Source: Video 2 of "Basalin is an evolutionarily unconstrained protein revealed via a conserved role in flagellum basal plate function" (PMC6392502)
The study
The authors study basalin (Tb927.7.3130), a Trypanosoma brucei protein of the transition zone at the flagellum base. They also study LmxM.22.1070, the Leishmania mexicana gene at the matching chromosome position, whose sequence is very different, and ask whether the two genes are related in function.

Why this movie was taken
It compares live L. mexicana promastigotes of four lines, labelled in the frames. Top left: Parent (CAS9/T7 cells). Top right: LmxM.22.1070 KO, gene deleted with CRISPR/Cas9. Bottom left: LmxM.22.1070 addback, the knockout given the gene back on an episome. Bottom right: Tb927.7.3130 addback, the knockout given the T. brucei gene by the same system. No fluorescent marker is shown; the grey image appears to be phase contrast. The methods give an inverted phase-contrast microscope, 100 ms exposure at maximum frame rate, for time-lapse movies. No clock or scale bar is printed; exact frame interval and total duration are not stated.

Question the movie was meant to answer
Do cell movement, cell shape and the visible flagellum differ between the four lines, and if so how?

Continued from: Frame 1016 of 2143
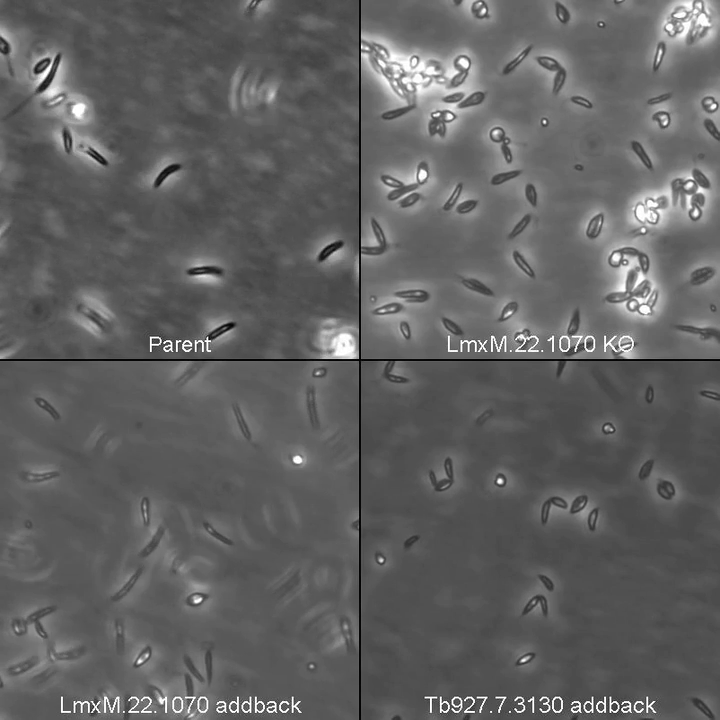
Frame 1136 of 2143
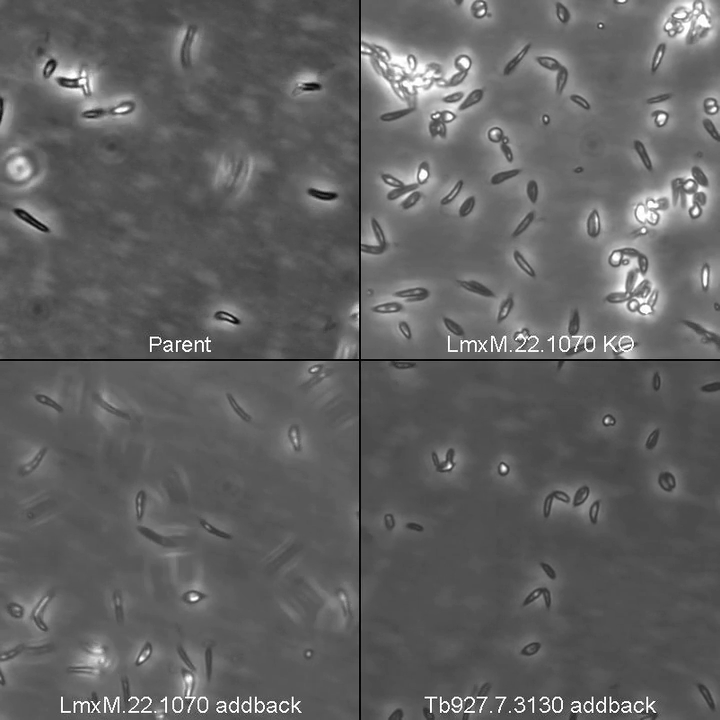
Parent flagella are again driving both runs and clockwise turns, so the handed bias persists and still fits wall-induced rolling, though intrinsic beat asymmetry remains possible. The right-hand cell makes a clockwise U-turn, heading left, up and then right, while the lower mid-field cell curves clockwise out past the lower edge. The small cell left of centre keeps circling. The mid-field cell runs about five body lengths flagellum first, then slows and swings clockwise, its thin flagellum now apparently folded back beside the body. Another comes into focus and swims roughly three body lengths with little curvature, so the bias is not uniform. The dark lower-edge cell just drifts and tilts.

In the LmxM.22.1070 addback, one long cell swims from mid-field down and out past the left edge, about five body lengths along a clockwise arc. Another comes in at the top and curves the same way, while neighbours merely drift.

Knockout cells stay put; the right-edge paired bodies roll into a single bright outline. Tb927.7.3130 addback cells shift upward, at most about one and a half body lengths, alongside drifting particles, and the V-shaped pair stays joined: still no rescue.

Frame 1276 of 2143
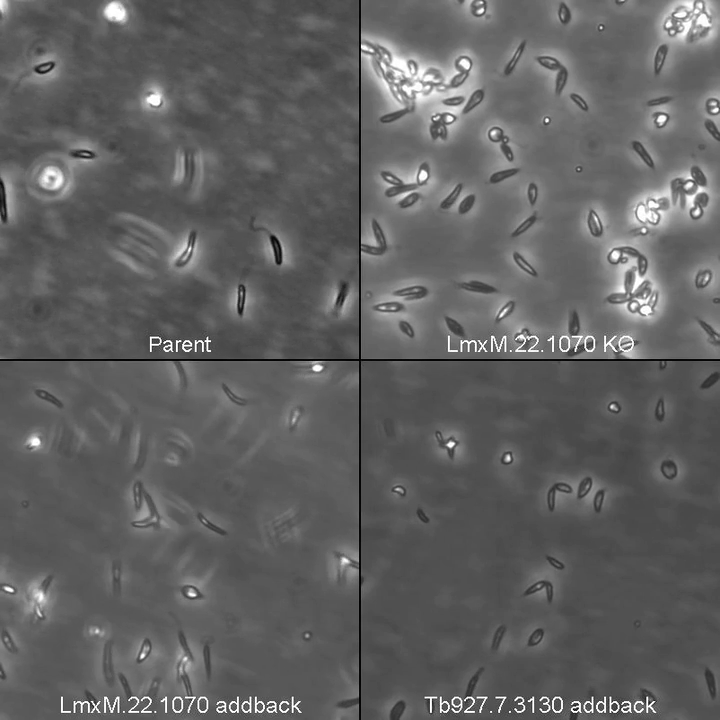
Parent flagella are still pulling cells around clockwise paths, now with the flagellum caught in mid-bend. The right-hand cell follows a three-quarter loop, down, left, then up, and in its later part a thin, wavy flagellum lies at the leading end. The cell left of centre repeats tight clockwise circles, about one and a half, which favours a stable beat or wall interaction over chance turning; it passed a bright, now end-on neighbour without staying joined. A defocused cell comes into focus and swims down about two and a half body lengths, its flagellum ahead. The dark lower-edge cell turns steeply but barely travels, possibly passively.

In the LmxM.22.1070 addback, one long cell enters from the left edge, arcs clockwise over about five body lengths and swims down into contact with two others, so rescue continues.

Knockout cells stay put; the right-edge bright outline rolls back into paired bodies. Tb927.7.3130 addback cells mostly shift upward by up to about two body lengths, some tumbling, while joined groups stay together: still drift, without clear rescue.

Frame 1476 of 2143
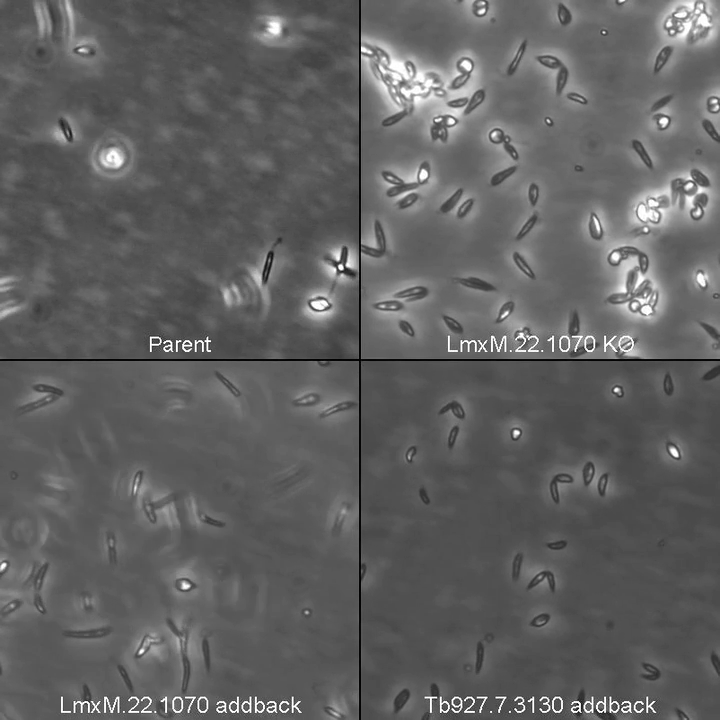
Parent flagella are holding a stable turning beat. The cell left of centre completes two clockwise loops of about equal duration, against the neighbours' drift. Such regularity argues strongly against random reorientation, but does not separate intrinsic beat asymmetry from wall-induced rolling. It overlaps the end-on cell twice without sticking. The right-hand cell, its flagellum curled ahead at the start, swims up, right and then down in a wider clockwise arc, while the bent cell beside it leaves past the lower edge. By contrast, another parent cell keeps a nearly straight flagellum and mostly drifts, so having a flagellum does not ensure propulsion.

In the LmxM.22.1070 addback, one long cell leaves mid-field and sweeps down and left for about seven body lengths, a second arcs up the right side for about five, and a third loops out over the top, all clockwise. Rescued cells therefore share the parent's turning bias, although many neighbours only drift.

Knockout cells stay put; the right-edge pair rolls into one bright outline again. One Tb927.7.3130 addback cell rises over two body lengths while a nearby V-shaped pair hardly moves, but its steady, unturning path still fits faster flow, without clear rescue.

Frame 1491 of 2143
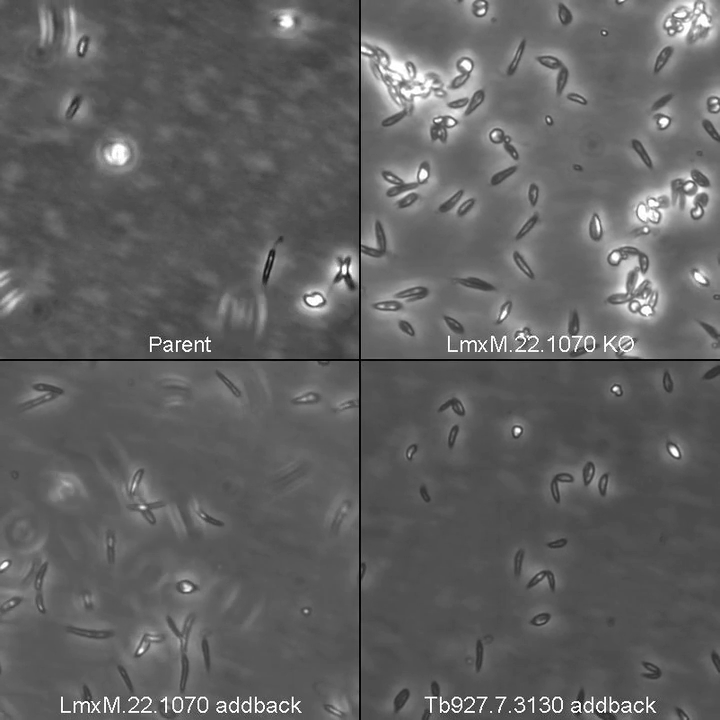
Individual parent flagella keep turning their own cells. The cell left of centre carries on its clockwise loop, swinging about a quarter of the way from one diagonal to the other as it advances roughly one body length, while the end-on cell beside it barely shifts. Near the top edge, however, another parent cell steepens from flat to nearly upright in the opposite sense with almost no travel. It may be tipping or tumbling, but it cautions against treating the clockwise bias as universal.

The mostly drifting parent cell's straight flagellum hooks slightly at its tip, straightens, then hooks again. This hints at weak distal bending without useful thrust. The crossed cells at the right edge rotate together and edge away from their bright neighbour.

In the LmxM.22.1070 addback, one long cell comes into focus and moves across its neighbour, consistent with rescue. Knockout cells hold position, with only slight tilting, and Tb927.7.3130 addback cells make only small shifts, so still no rescue is visible.

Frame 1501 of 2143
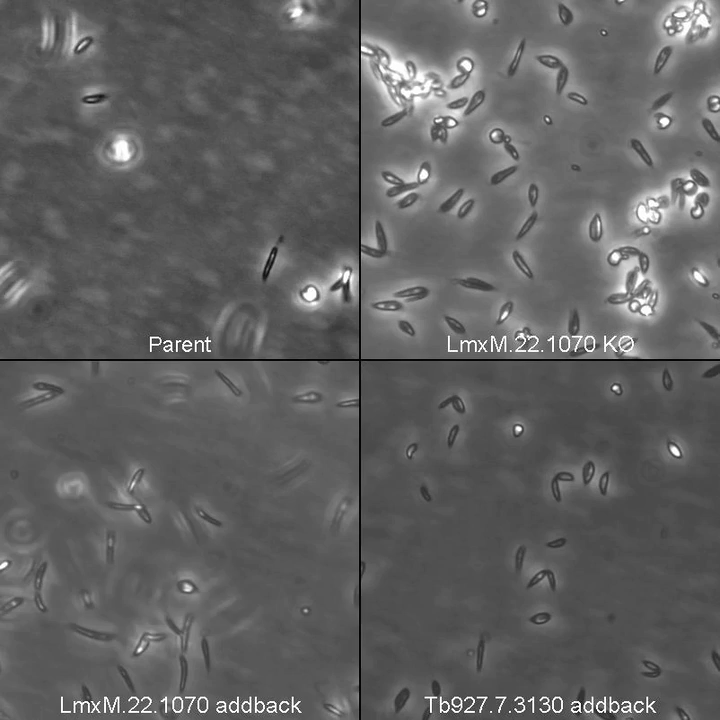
The circling parent cell left of centre keeps turning clockwise, swinging from a steep diagonal to nearly flat as it advances about one body length. The end-on cell beside it barely drifts, so the circling cell's own beat must supply most of the thrust and torque, even though the panel briefly cuts to another field.

The parent cell near the top edge tilts back clockwise without travelling. Its earlier opposite turn was therefore probably rocking or tumbling, and is weaker evidence against a clockwise bias than I suggested. The cell with the straight flagellum still makes almost no headway. In the crossed pair at the right edge, one body swings relative to the other while they stay in contact.

In the LmxM.22.1070 addback, one of two crossed cells slides lengthwise by over half a body length while its partner stays put, which fits restored propulsion rather than drift. Knockout cells hold position, and Tb927.7.3130 addback cells shift or tilt only slightly, with no sign of rescue.

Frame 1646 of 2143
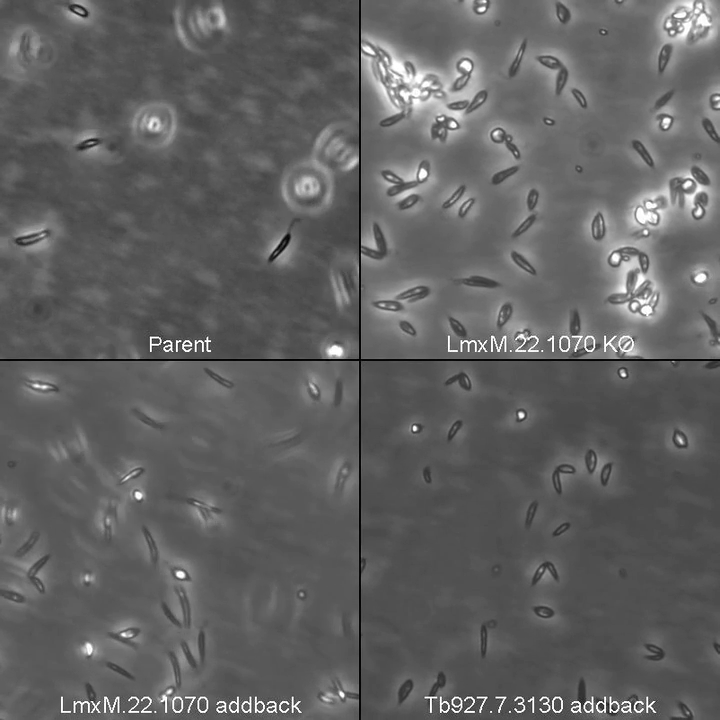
The circling parent cell is running a very stable turning beat. It completes about one and a half more clockwise loops, each as long as the earlier ones, while its loop centre stays almost fixed and the defocused end-on cell beside it drifts away. A cell circling close to the glass, where flow is slow, would behave this way. That modestly favours wall-induced turning, though intrinsic beat asymmetry could still contribute.

The crossed parent cells align side by side and travel about two body lengths together against the drift before leaving past the lower edge. They are therefore self-propelled despite being paired, perhaps as daughters late in division. The cell with the straight flagellum slowly turns clockwise, and its flagellum ends up clearly hooked at the tip, still with little headway.

In the LmxM.22.1070 addback, crossed cells have parted. One long cell sweeps in from the left and over in a clockwise arc of about six body lengths, another runs nearly straight for over four, and a third curves clockwise near the top, so rescued swimming is vigorous in these cells. Knockout cells stay put, one tipping end-on. Tb927.7.3130 addback cells shift upward unequally, the farthest about as far as a free particle, so flow remains sufficient.

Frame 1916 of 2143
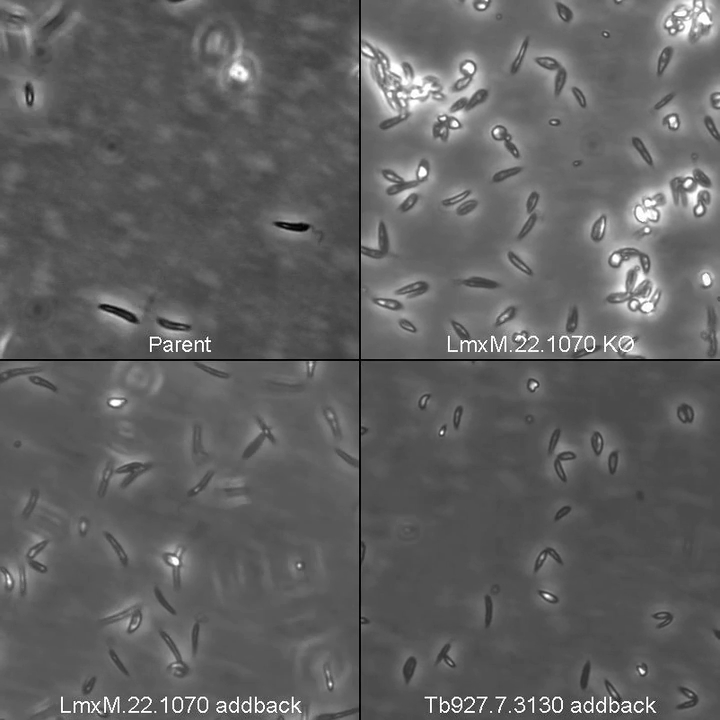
A parent cell now turns counterclockwise, so the clockwise bias I described is not universal. The cell near the left edge heads down, its flagellum bent toward its left side, and then curves rightward across the lower field, flagellum leading for much of the arc. A second parent cell comes in from the right and curves clockwise beneath it, and a third swims left and then up, also clockwise, flagellum ahead. Wall-induced turning alone should favour one sense, so beat shape or cell curvature probably also contributes.

The small circling parent cell finishes another loop, then turns almost on the spot, faster than before, as a defocused cell passes under it. Still clockwise, it shifts toward the left edge and resumes a loop there. Contact or a change of beat could tighten its turn.

The slow-moving parent cell pivots clockwise to nearly horizontal with its flagellum still hooked at the tip. A weak, lopsided distal bend could supply that torque, though flow could too.

In the LmxM.22.1070 addback, one long cell sweeps counterclockwise along the lower field and up the right side for more than ten body lengths, while others make clockwise arcs of several, so rescued cells also show both senses. Knockout cells hold position with slight tilting. The farthest-moving Tb927.7.3130 addback cell rises two to three body lengths, matching a free particle beside it, and its V-shaped pairs remain joined, so rescue is still not evident.

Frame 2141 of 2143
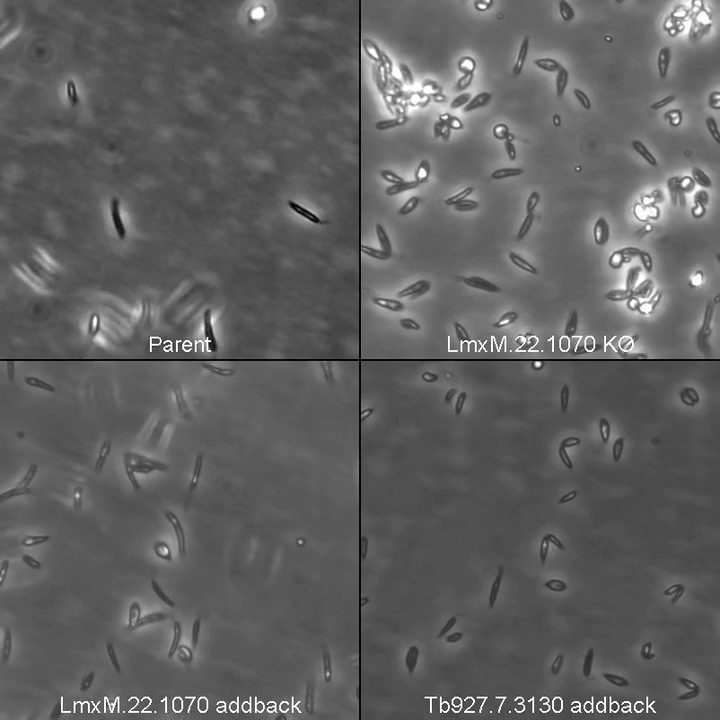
A parent cell changes its turning sense, so the bias is not fixed for each cell. Two cells meet in the lower field, cross and part. The cell that had curved counterclockwise emerges heading up, then arcs clockwise until it points down, its thin flagellum leading for most of the turn. The flagellum, bent to the cell's left before contact, bends to its right afterward, so the turn follows the side of the bend. Contact may have changed the beat or posture, or the cell may have rolled half over, which would reverse the turn seen from above without any change in beat. Its partner continues left, flagellum first, and leaves. The small parent cell circles clockwise about twice more in its new place, another cell enters from below and runs upward about three body lengths, and the hooked-flagellum cell only tilts.

In the LmxM.22.1070 addback, touching cells part and swim off, and one long cell sweeps clockwise out past the left edge, about six body lengths, so native-gene rescue persists, unevenly. Knockout cells only tilt in place, consistent with lost propulsion, though missing and very short flagella look alike here. Tb927.7.3130 addback cells drift about a body length or less, outpaced by a free particle. One touching pair appears to separate, but no swimming follows: the trypanosome gene gives no visible rescue, whether through incompatibility or poor expression.

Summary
*Leishmania* promastigotes swim by flagellar beating; known tip-to-base waves pull the cell flagellum first. Without a clock, times here are frame numbers. Known beats of about 20 to 25 Hz (PMC7595685) blur within a 100 ms exposure, so the movie shows flagellar posture and paths, not single waves. Parent flagella changed shape visibly by frame 111 and led swimming cells by 186–286; one cell ran about eight body lengths against the drift by 446. One small cell circled clockwise almost throughout (1–2141), interrupted only by tight turning in place around 1740–1800. Another turned counterclockwise by 1916, then clockwise after crossing a neighbour by 2141, as its flagellum bent to the other side. LmxM.22.1070 addback cells swam from the first interval (1–56) and made arcs of three to more than ten body lengths (for example 611, 1476, 1916), mostly clockwise, although many neighbours stayed put. Many knockout cells and clumps remained recognisably in place from 1 to 2141, with only tilting, rolling or jostling. Tb927.7.3130 addback cells shifted smoothly in one shared direction, often like free particles, which fits flow. The native gene product therefore supports propulsion. A transition zone defect blocking axoneme assembly could explain its loss, but the movie does not show structure.

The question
The movie answers the movement question clearly, and the shape and flagellum questions only partly. Parent cells swim (186–446, 1016, 1916–2141); knockout cells do not visibly swim (compare 1, 866, 2141). The native-gene addback restores swimming in some cells (56–286, 611, 1476–2141): its fastest tracked cells reached about 85% of the parent's top speed per frame. The fastest Tb927.7.3130 addback cells reached only about a quarter of it, nearly all in the same direction, so the trypanosome gene shows no clear rescue (286, 611, 1916). These ratios assume equal frame intervals in the four panels. Many knockout cells look plumper and Tb927.7.3130 addback cells shorter, but measured knockout outlines overlap with the parent's, so shape is not settled. Parent cells have visible long flagella (111, 1476). A still flagellum should be easier to see than a beating one, yet no convincing long flagellum appears in the two non-swimming lines, so theirs are probably short or absent. A few knockout cells bear a short extension (446, 1276), which could be a stub. Failed rescue does not disprove orthology, because protein expression is not shown.

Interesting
1. Parent and native-addback cells mostly turn clockwise on screen, but each line also has a counterclockwise turner (1916), and one parent cell switches sense (1916–2141). Rolling near the glass, a lopsided flagellar bend, or a half-roll of the body could combine. Simulations of a planar beat did not predict stable wall accumulation (PMC6333917), so wall attraction alone is a weak explanation. I am confident of the circling and the switch, less so of the cause. Tracking many cells near each surface and in mid-depth, with high-speed flagellar imaging, would separate these causes.

2. One parent cell has a long flagellum, later hooked at its tip, yet makes little headway (1476–2141). Its beat may be weak, or its flagellum may touch the glass. Confidence is moderate. High-speed waveform imaging, on treated and untreated glass, would distinguish them.

3. V-shaped pairs stay joined in the trypanosome-gene addback (286–2141), and knockout clumps persist. In procyclic trypanosomes, paralysed mutants fail at final cell separation and shaking rescues them (reviewed in PMC1579245), and the companion RNAi movie also shows trypanosome clumps at 48 and 72 hours. The *Leishmania* groups could arise the same way, or cells may simply adhere. I am sure the groups persist, but unsure why. Mixing differently labelled cells, staining DNA, following divisions and agitating cultures would test this.

